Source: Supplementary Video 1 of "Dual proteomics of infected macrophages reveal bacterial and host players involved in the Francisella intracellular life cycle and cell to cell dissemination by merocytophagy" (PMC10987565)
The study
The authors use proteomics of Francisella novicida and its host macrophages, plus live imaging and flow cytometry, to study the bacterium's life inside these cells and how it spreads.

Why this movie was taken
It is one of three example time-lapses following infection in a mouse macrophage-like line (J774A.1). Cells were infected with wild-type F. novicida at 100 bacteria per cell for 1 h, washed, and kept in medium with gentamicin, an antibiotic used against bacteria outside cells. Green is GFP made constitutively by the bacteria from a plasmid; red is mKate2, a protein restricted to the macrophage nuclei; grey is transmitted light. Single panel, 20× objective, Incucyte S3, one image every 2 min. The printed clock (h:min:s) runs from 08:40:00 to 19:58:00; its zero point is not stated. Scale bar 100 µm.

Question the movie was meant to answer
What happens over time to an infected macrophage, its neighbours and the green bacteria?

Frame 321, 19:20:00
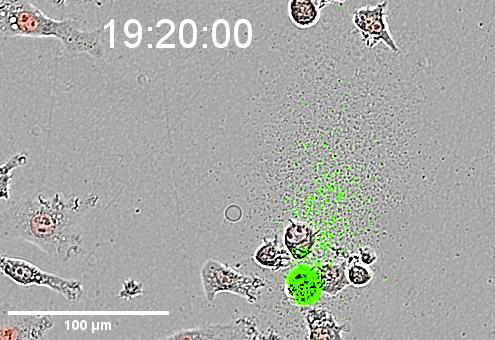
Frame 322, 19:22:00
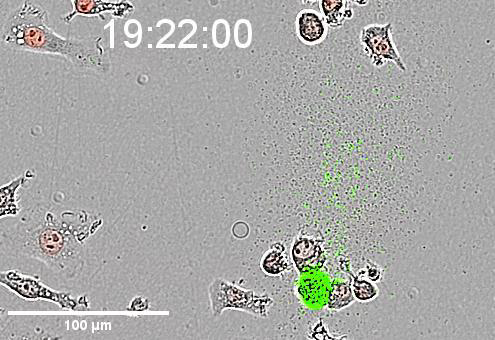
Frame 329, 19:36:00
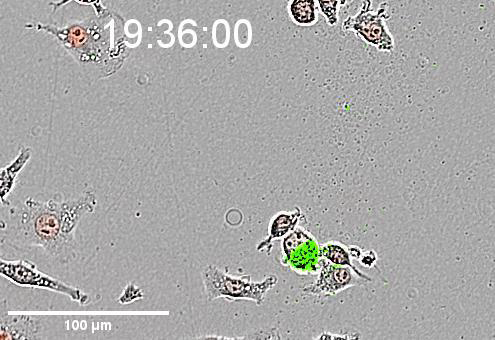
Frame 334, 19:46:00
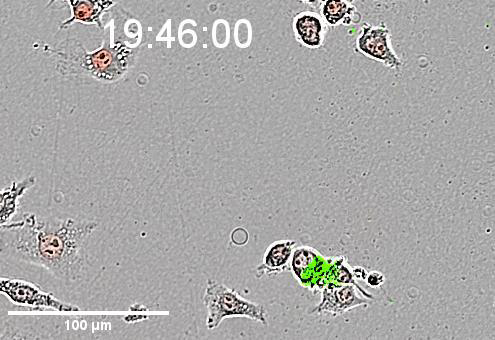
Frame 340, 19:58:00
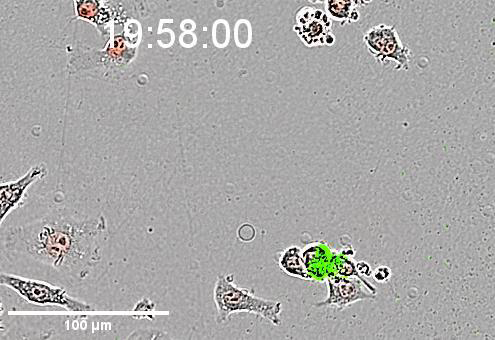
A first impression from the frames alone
One bacteria-packed corpse appears to be split unequally between two macrophages. Frames show: a round GFP mass stretches to about 25 µm between two nuclei that stay put, then resolves into a dense lobe beside one nucleus and a sparse patch beside the other. Inference: competing phagocytes may tear a softened corpse, so one death could seed two hosts with very different doses in the same minutes. That would be a natural source of cell-to-cell variation in later infection. GFP lying over the cells is not excluded.

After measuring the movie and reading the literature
Neighbouring macrophages split one bacteria-packed dead cell unequally
The bacteria-filled remains of a burst macrophage start to be shared unequally by two neighbours in this movie but are not fully divided when it ends; in one event of another movie the green remains of an apparently ruptured cell do divide, among three neighbours, in shares of roughly 52, 37 and 11 percent.

No z-sections, membrane label or viability dye exist in these movies, so whether bacteria enter the recipients, and whether they live, is untested. A finished split is also not seen in the movie where it was reported.

A macrophage packed with green Francisella bursts at 19:16, leaving a compact green remnant among its neighbours. The remnant is first pressed against the upper-left cell. From frame 333 a sparser patch appears beside the right-hand nucleus, whose share of the green rises from 0.04-0.09 to 0.13-0.21. The mass is about 18-22 µm long, not 25. Against a split, it remains one connected object, and the dip between lobes almost vanishes at frames 339-340.

Movie 3 proves to be the same field on the same clock, offset by 322 pixels. It follows the right-hand recipient for about an hour more, rounding up with green puncta within its outline. That speaks against a patch that washes away, but does not prove uptake. The other recipient is out of frame.

Movie 2 holds the clearer case. A ball-like infected cell held by neighbours appears to rupture at about frame 496: particles show up in the medium, although the green area gives no clean jump. Over 40-50 min the mass is drawn towards three nuclei and becomes three patches that stay with their cells as they part. At frame 520 shares were about 52, 37 and 11 percent, little changed by threshold. A second remnant there is unresolved. Completed division was thus seen in 1 of 3 remnants.

The best explanation is shared, unequal engulfment of a remnant, about 75% for the Movie 2 event and 60% for the main movie. The idea that this seeds infections of different size is not favoured: green falls in 3 of 3 patches over the next 80 min. Digestion, GFP loss and focus cannot be told apart.

The paper reports that several clustered cells become infected, but sets lysis against contact spread and describes donors as alive. Fig. 4 shows the burst and the pre-split cluster only. An earlier transfer in Movie 2, by frame 371, came while the donor looked intact, so live transfer stands.

The nearest paper opened reports transfer between live J774 macrophages; uptake of dead infected macrophages is known for M. tuberculosis. What is left is the unequal sharing of one Francisella remnant, in one complete and one unfinished event. Imaging with a donor viability dye and two-colour recipient membranes would decide it.

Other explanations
(1) Green lies over or between cells, not inside: about 15% in Movie 2, 30% in the main movie. For: 2D, low resolution, lobes joined at frame 340. Against: patches follow separating cells; N2 keeps puncta for about an hour.
(2) Transfer from a living donor (merocytophagy), the paper's label for Movie 2: about 15% for the 496-520 event. Against: particles appear first and no separate donor is seen afterwards. For: no viability dye, no clean area jump. It remains a good reading of an earlier transfer in Movie 2, where a lower neighbour is green by frame 371 beside a donor that looks round and intact.
(3) N1 and N2 took up bacteria separately, for example from the spray: about 10% in the main movie. For: N1 carried a small green patch (33-42 px) before the burst, frames 317-318. Against: N2's share rises with the total roughly flat.
(4) Passive collapse, rotation or focus change of the remnant: about 15% in the main movie, where the dip closes at 339-340; under 5% in Movie 2.
(5) The left recipient in Movie 2 is the surviving donor: about 10%. Against: left cell and nucleus are seen beside the green ball at 494, and one nucleus is seen there at 510-520. Saturated green hides the frames between.
These overlap and are not meant to sum to 100%.

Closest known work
Nearest opened: PMC4786427 (Steele 2016, passages): live imaging of F. tularensis passing between J774 macrophages on contact. Same genus and cell line; differs because donor and recipient typically stay motile. Left as new: division of one remnant among several recipients, in unequal shares, after apparent rupture.
PMC5319838 (Mahamed 2017, passages opened): macrophages internalise dead infected cells, and amount taken up affects their death. Same corpse uptake and dose logic; M. tuberculosis, and the passages read do not describe splitting of one corpse.
Abstracts only: PMC3019512 and PMC4509513, recruited macrophages phagocytose dying M. marinum-infected cells; PMC10611922, organelles stay in pyroptotic corpses; PMC6499538 and PMC12043706, live-donor transfer.
Lead from memory, untested: Davis and Ramakrishnan 2009, which I recall reports several macrophages eating one infected corpse in zebrafish. If so, only the Francisella case and the measured shares are new.

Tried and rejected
Green thresholding alone did not separate the lobes in the main movie, so axis profiles were used; this itself counts against a finished split. The red-minus-blue nuclear map was too corrupted by colour compression to find a donor nucleus. Summed GFP in Movie 3's left strip was rejected as a decay measure because cells leave the field. Frame jitter of up to about 20 px was avoided by measuring relative to nuclei. Green area as a marker of rupture in Movie 2 was rejected: values before (998-1295 px) and after (1300-1442 px) nearly meet. Summed green there also varied from 108 to 166 thousand units. Shares after about frame 530 are not used as partition values because the signal is fading.

